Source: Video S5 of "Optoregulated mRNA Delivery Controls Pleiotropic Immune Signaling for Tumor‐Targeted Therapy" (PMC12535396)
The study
The authors make a Light-Induced Transfection System (LITS), nanoparticles of mRNA complexed with a PEG-poly(L-lysine) polymer carrying the photosensitizer IR780, and test it as an mRNA carrier in cultured cells and mice.

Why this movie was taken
It is one of a pair (Videos S4 and S5) comparing free mRNA with LITS-carried mRNA in the blood after intravenous injection. Earlobe vessels of a living mouse are filmed by intravital confocal microscopy. Red is Cy5 attached to luciferase mRNA; it reports the label, not protein expression. This file is most likely the LITS injection, but it carries no treatment label, so free mRNA cannot be excluded. Single panel; the printed clock runs from 0.064 to 25.060 min. Scale bar 100 µm. The exact moment of injection is not stated.

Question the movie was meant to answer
How does the labelled mRNA appear and behave in the vessels over time after injection?

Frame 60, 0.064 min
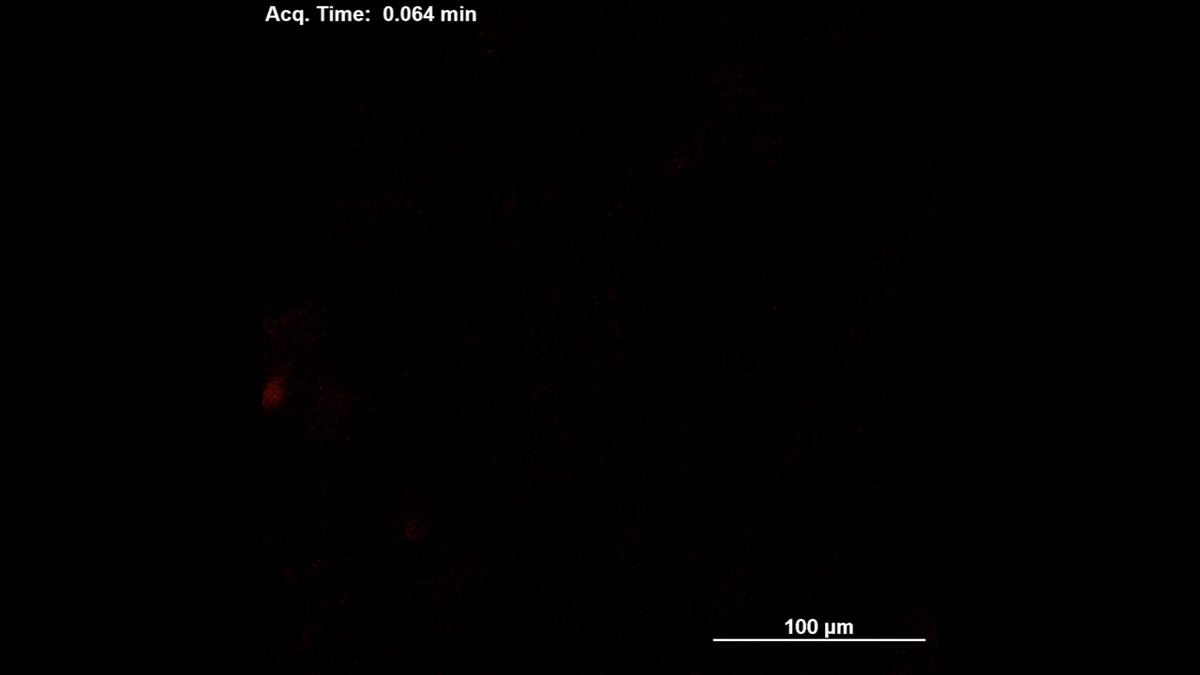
The mouse earlobe is a thin sheet of skin supplied by small arteries, capillaries and veins, whose endothelial walls hold back large solutes while blood carries plasma past them. Once Cy5-mRNA enters a tail or other vein, the heart should spread it to the ear within seconds, so Cy5 in the ear vessels reports how much label is circulating. The movie's opening title states that the mRNA was injected inside LITS. Blood plasma is known to contain RNases that attack free mRNA (PMC1524753), and kidney and liver take up the pieces. In LITS, poly(L-lysine) binds the mRNA's phosphates and PEG shields the particle from proteins and phagocytes, which should slow both losses. The experiment tests whether the label stays in the plasma, clumps, sticks to the wall or leaks out. Cy5 marks the label only, so it cannot show that the mRNA is intact.

At this moment the blood carries no detectable Cy5: no vessel stands out from the tissue, and even strong brightening yields mostly scattered detector noise. A small bright spot at one edge of the field and a few fainter patches, tens of micrometres across, do not form vessel-like tubes. They are probably autofluorescence from hair follicles, sebaceous glands or other skin structures. The ear therefore appears to be at baseline, before the dose has arrived, though the injection time is not given.

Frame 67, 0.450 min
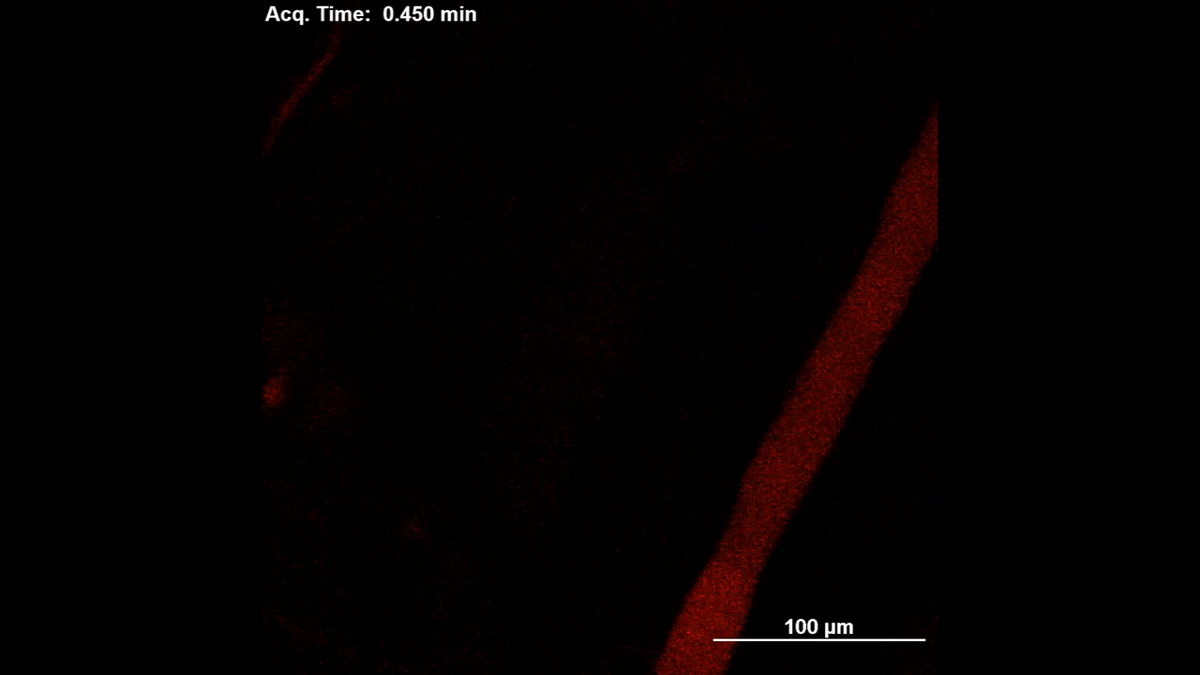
The dose has reached the ear: within about 23 s the heart has carried Cy5-mRNA from the injection site through the lungs and into the skin circulation. Plasma now fills a vessel about 26 µm wide, an arteriole or venule, and a thread-like vessel of capillary calibre, about 5 µm wide, at the far side of the field. Label in both shows that it is passing through the microcirculation as well as the larger vessel.

Cy5 spans the larger lumen almost evenly, without large clumps or a bright wall-bound rim, as expected for solutes or small particles mixed by flowing blood. The tissue alongside stays dark, so the endothelium shows no detectable leak yet. The lumen is about half as bright again toward one end, probably because the vessel's depth or the tissue above it differs there.

The faint patches have not moved, supporting the earlier autofluorescence reading. Arrival alone says nothing about protection by the carrier: in the companion free-mRNA movie, label has also filled the first vessels by 0.451 min. Persistence will be more informative.

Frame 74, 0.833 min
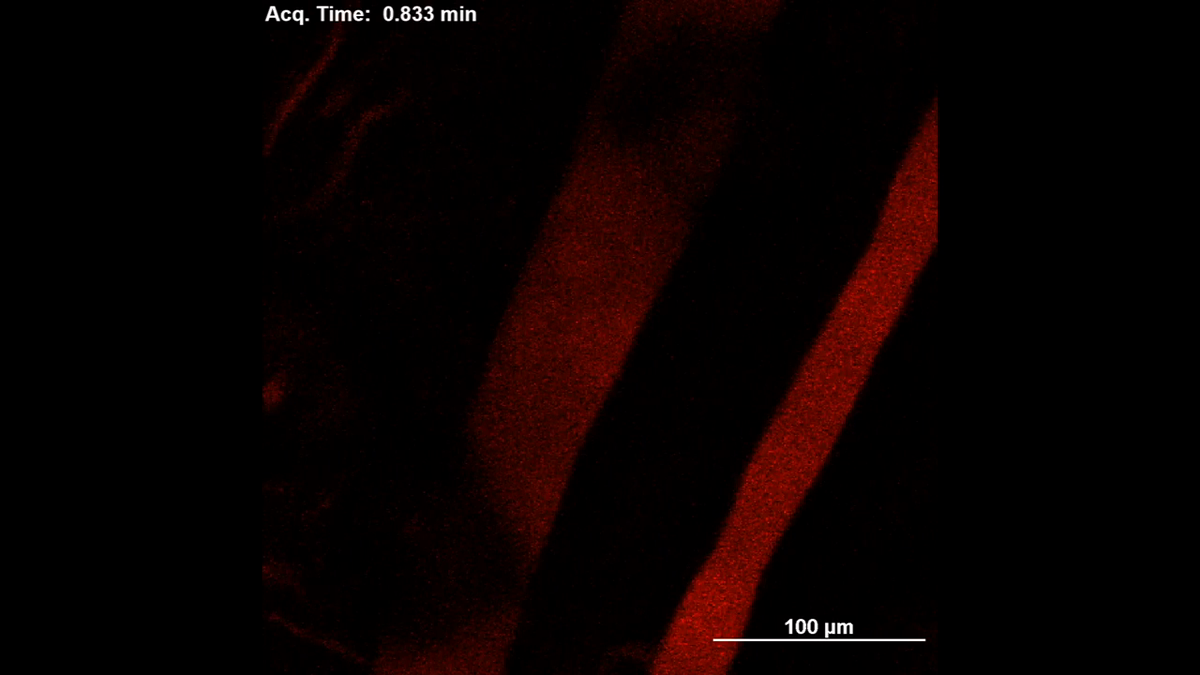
Labelled blood has now crossed the capillary bed and is draining into a vein. A vessel about 60 µm wide, running beside the first and nearly dark 23 s ago, has filled with Cy5. This order settles the earlier "arteriole or venule" question: the narrower, early-filling vessel is most likely the arteriole and the wider, later one its companion venule. Flow direction itself is not visible.

The arteriole has brightened too, so its plasma concentration was still rising. The venule remains dimmer, probably because returning blood is still mixed with unlabelled blood from slower capillary routes. Its darker stretches could be unlabelled inflow, but overlying tissue or a dip out of focus is equally plausible.

More capillary-sized threads have appeared on the venule's far side, showing wider microvascular perfusion. Cy5 still fills the lumens without obvious clumps, and the tissue between the paired vessels stays dark, so no leak is detectable.

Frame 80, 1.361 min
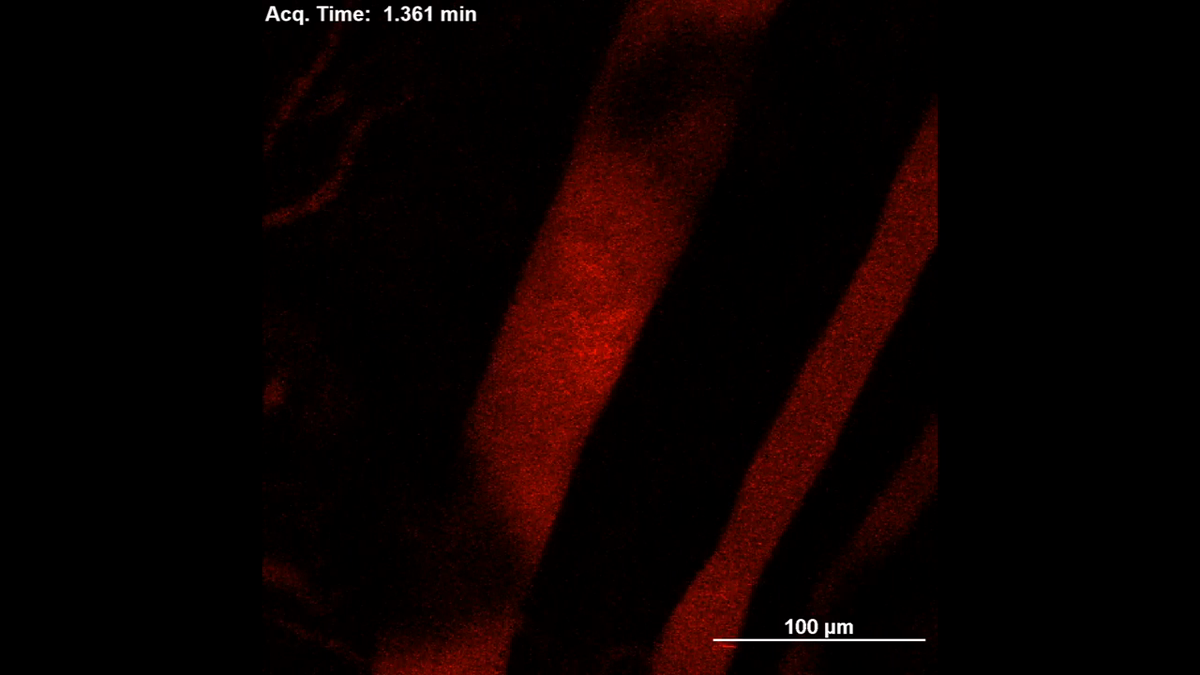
The labelled front has moved through to the venous side: over about 32 s the venule has nearly doubled in brightness and now outshines the arteriole by about half, while the arteriole has dimmed by roughly a quarter. This fits the first concentrated pass of the dose leaving the arterial supply, as Cy5-mRNA mixes into the whole blood volume and label-rich blood returns from the capillaries. Opposite changes in neighbouring vessels argue against a simple detector change. The venule's higher level need not mean a higher concentration, because a wider lumen can fill more of the optical section. One fall cannot yet be read as clearance.

The capillaries divide the same way: the early-filling thread beyond the venule dims with the arteriole, while the next one brightens and fills along more of its length. Brighter and darker stretches of the venule lie largely where they did while it was filling, so depth or overlying tissue explains them better than separate streams or unlabelled inflow.

A dim vessel, roughly 20 µm wide, has appeared beyond the arteriole, probably another late-filling venule. The tissue between the paired vessels remains dark, with no detectable leak.

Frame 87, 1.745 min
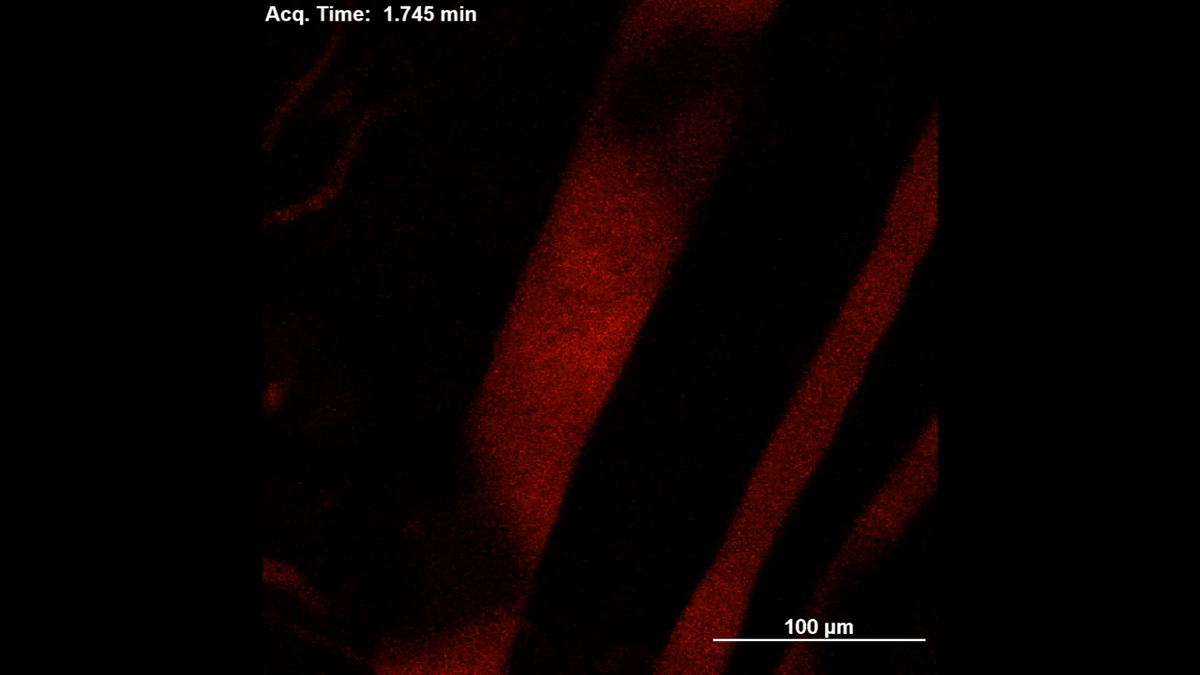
Arterial and venous plasma now lose label together: over 23 s the arteriole and its companion venule each dim by about one sixth, so the venule keeps the same lead over the arteriole. First-pass mixing between these two vessels therefore seems largely complete, and the shared fall reflects spread into slower parts of the blood volume, early removal or both. Slower paths are still filling. The vessel beyond the arteriole has brightened and filled more continuously, supporting its reading as a slower-draining venule, and a short vessel segment about 11 µm wide beyond the companion venule has also brightened and lengthened.

The arteriole has narrowed from about 27 to 23 µm, roughly 16%, along most of its visible length, while the venule's outline has barely changed. That selectivity suggests smooth-muscle constriction and strengthens the arteriole identification. Spontaneous vasomotion or sympathetic tone, which are known in mouse ear arterioles (PMC4188025), could be responsible; a reaction to the injection or a small depth shift is also possible.

Cy5 remains confined to the lumens, with no clear clumps, wall rim or leak into the tissue between them.

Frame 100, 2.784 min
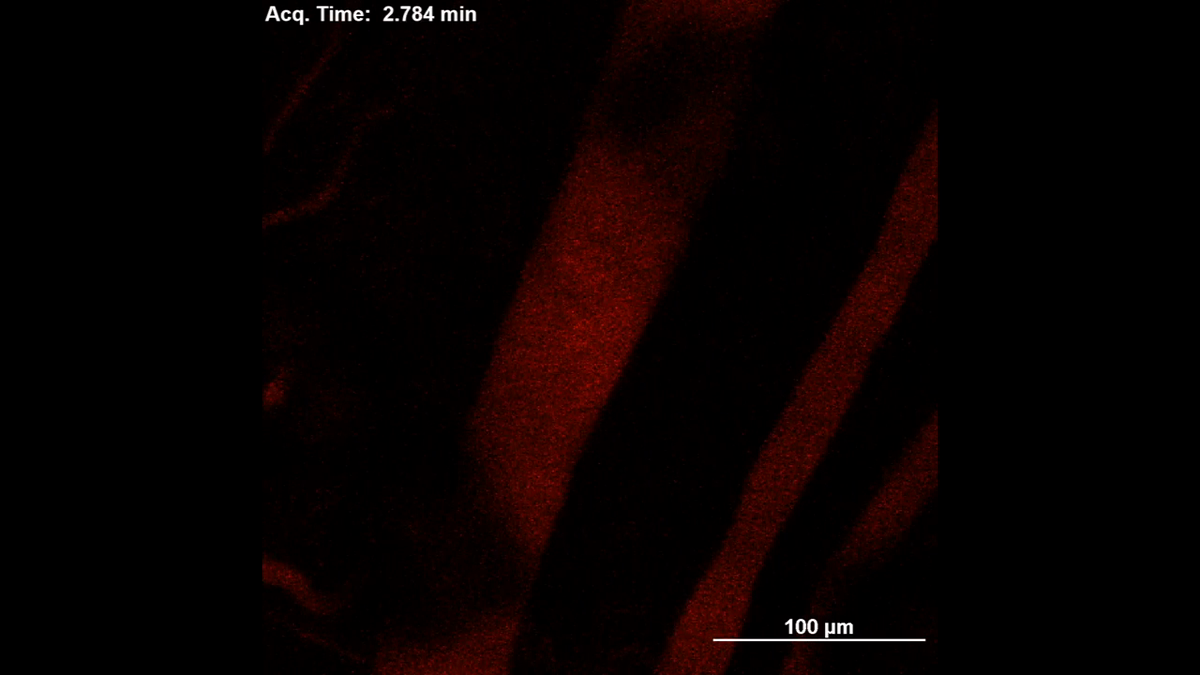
The circulation now seems to be losing Cy5-mRNA rather than just redistributing it. Over this minute the arteriole, its companion venule and the thin capillaries beyond the venule dim together, the two large vessels by about a fifth to a quarter. Mouse blood is known to recirculate within seconds, so the shared fall probably reflects early removal from plasma by liver, spleen or kidney, or binding to endothelium elsewhere. The autofluorescent edge spot does not dim, arguing against a purely optical loss, and bleaching should matter little in constantly renewed blood. The rate does not yet separate LITS from free mRNA, which falls at a similar pace in the companion movie.

The short vessel segment beyond the venule does the opposite: it brightens and fills further along its length. It is probably poorly perfused, so labelled plasma enters and leaves it slowly; retention of label there is also possible.

The arteriole narrowed further by 2.13 min, to about 20 µm, then widened to about 24 µm by 2.78 min without regaining its width at arrival, while the venule kept its width. This partial reversal fits changing smooth-muscle tone and weakens a focus shift as the cause; a response to the injection remains possible. No clumps, wall-bound rim or tissue signal appears between the paired vessels.

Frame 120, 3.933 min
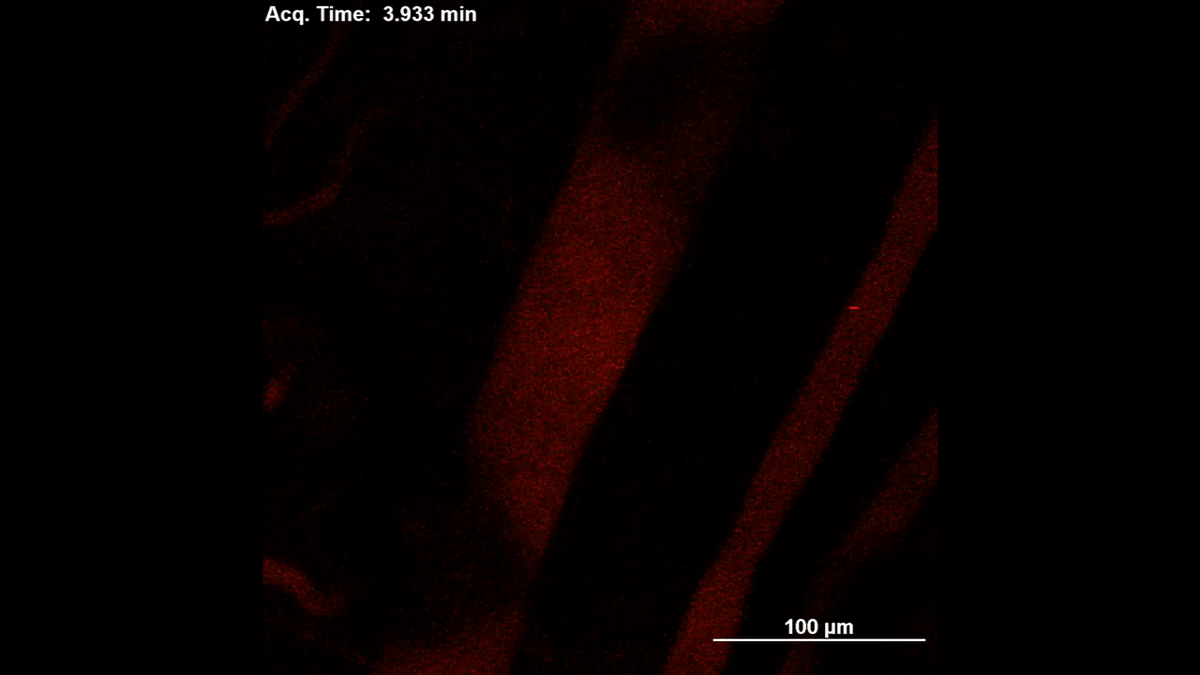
The circulation keeps losing Cy5-mRNA, but only gradually: over 69 s the arteriole and its companion venule dim by 15–18%, yet stay clearly filled about 3.5 min after label arrived. Slow removal by liver, spleen or kidney is still the likeliest cause. The autofluorescent edge spot dims by a similar fraction, so a slight focus shift or bleaching may add to the apparent loss. Persistence alone does not yet show protection by LITS, because free-mRNA label is also still plain at this age in the companion movie.

The short vessel segment beyond the venule holds its brightness while the main lumens dim, as expected if its plasma is exchanged slowly or label is retained there.

The arteriole has constricted again, narrowing by roughly 13% within the first 16 s and staying near 20–22 µm, while the venule keeps its width. A second constriction strengthens fluctuating smooth-muscle tone over a single reaction to the injection.

A bright streak about 5 µm long appears in the arteriole, close to its wall. Because it occupies only one or two scan lines, it is probably a labelled aggregate or cell swept past quickly; a wall-bound particle should span several lines. A detector spike is also possible. No rim or leak into the tissue between the paired vessels accompanies it.

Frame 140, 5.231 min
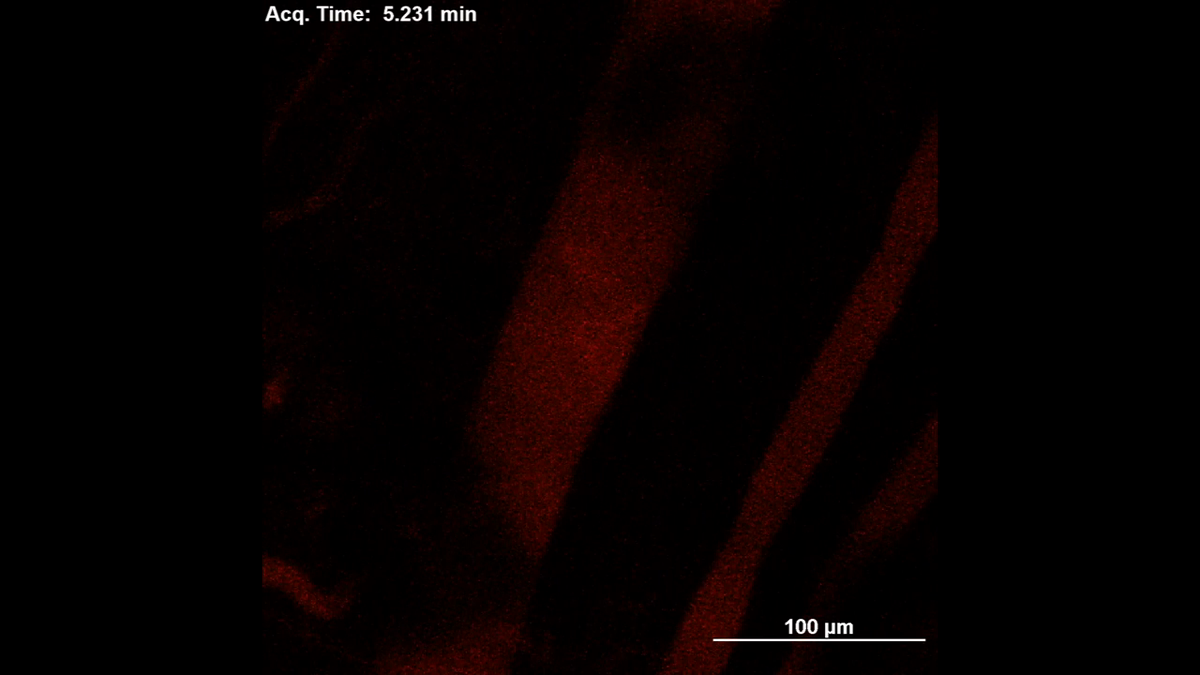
The circulation continues to lose Cy5-mRNA slowly: over 78 s the arteriole and its companion venule dim by only about 4%, and all the larger vessels remain filled almost 5 min after label arrived. The decline is gentler than the early post-peak fall, as expected once mixing is over and organ uptake, renal loss or slow carrier breakdown dominates. Free-mRNA label is still falling faster at this stage in the companion movie, so slower loss here fits protection by LITS without proving that the mRNA is intact.

The arteriole relaxes again, widening modestly, from about 20 to 21–22 µm, by 4.3 min and staying somewhat wider than at 3.93 min, while the venule's outline holds. This adds another turn to the probable fluctuation in smooth-muscle tone.

The bright streak is gone by 4.3 min, which favours a passing particle or detector spike over firm wall adhesion. Two thin capillaries beyond the venule dim but stay traceable, while the short segment near them keeps its brightness and label reaches slightly farther along it. That contrast fits slow plasma exchange in the segment, though local retention of label is possible. The tissue between the paired vessels stays dark, with no visible leak.

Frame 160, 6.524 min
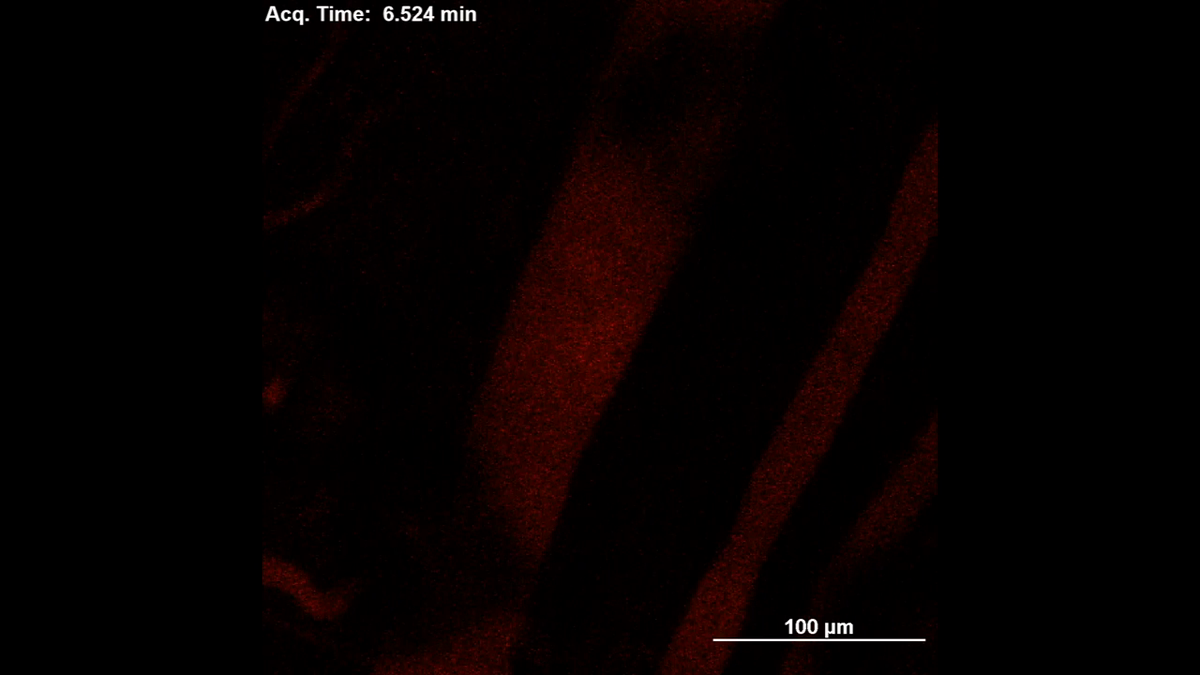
The circulation has reached a slow phase of Cy5-mRNA loss. Over 78 s the arteriole and its companion venule dim by only about a tenth, and both remain filled about 6 min after label arrived. The tracer is therefore leaving plasma much more slowly than just after its peak, probably through gradual organ uptake or carrier breakdown. This suits a shielded LITS particle, but lingering labelled fragments remain possible.

The arteriole shows no clear new constriction and keeps a width of about 21–22 µm, still narrower than when label first arrived. These views are tens of seconds apart, whereas vasomotion in ear arterioles of conscious mice can cycle in about 4 s (PMC4188025), so a fast rhythm could continue unseen.

The thin capillaries beyond the venule are still faintly traceable, so their earlier fading did not mean that labelled plasma had left them for good. The lumens remain free of obvious clumps or a wall-bound rim, and the endothelium still shows no visible leak into the tissue between the paired vessels.

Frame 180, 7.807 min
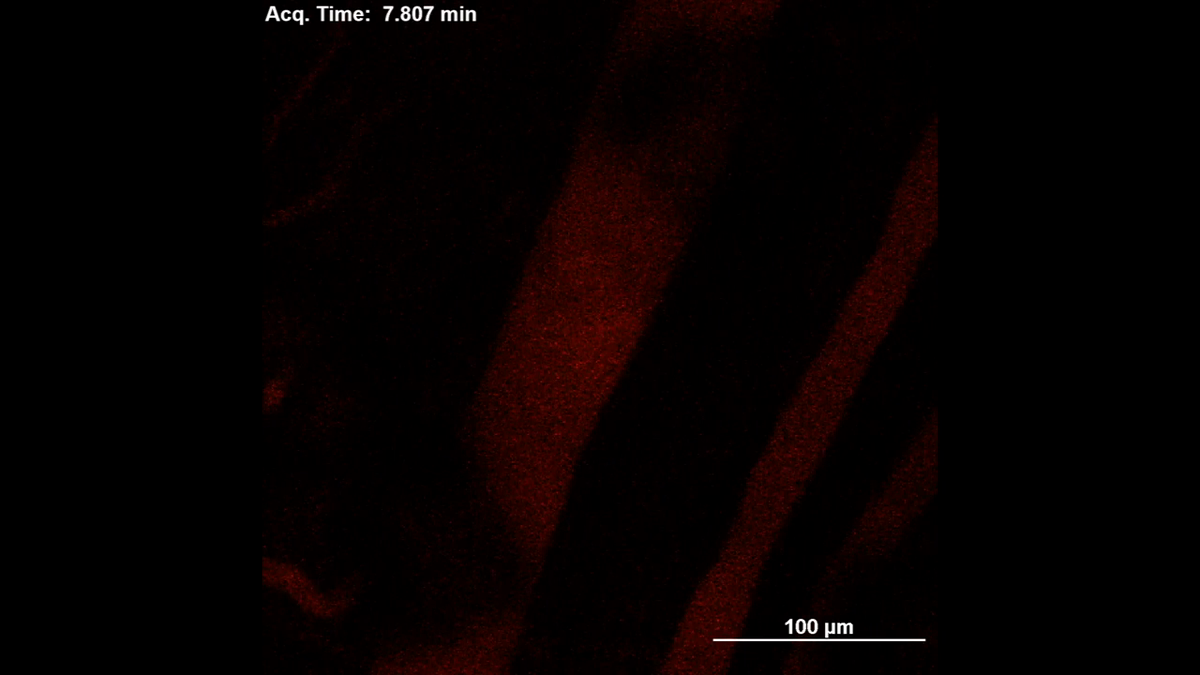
The ear circulation stays in its slow-loss phase. Over 77 s the Cy5 label in the arteriole and its companion venule changes little beyond frame-to-frame noise, and both remain evenly filled more than 7 min after arrival. Plasma removal by organs is therefore slow relative to this interval. That is consistent with PEG-shielded LITS particles avoiding rapid capture, but Cy5 alone cannot tell intact complexes from labelled fragments.

The arteriole appears to narrow slightly along its middle stretch by about 7.3 min and to widen again by 7.8 min, while the venule keeps its outline. If real, this is weaker vasomotion than before, so smooth-muscle tone has probably not gone completely quiet; the change is close to the limit of what the noisy edges allow.

The thin capillaries beyond the venule are fainter but still traceable, so some labelled plasma still reaches them. The endothelium shows no visible leak between the paired vessels, and no persistent clumps or wall-bound rim have formed.

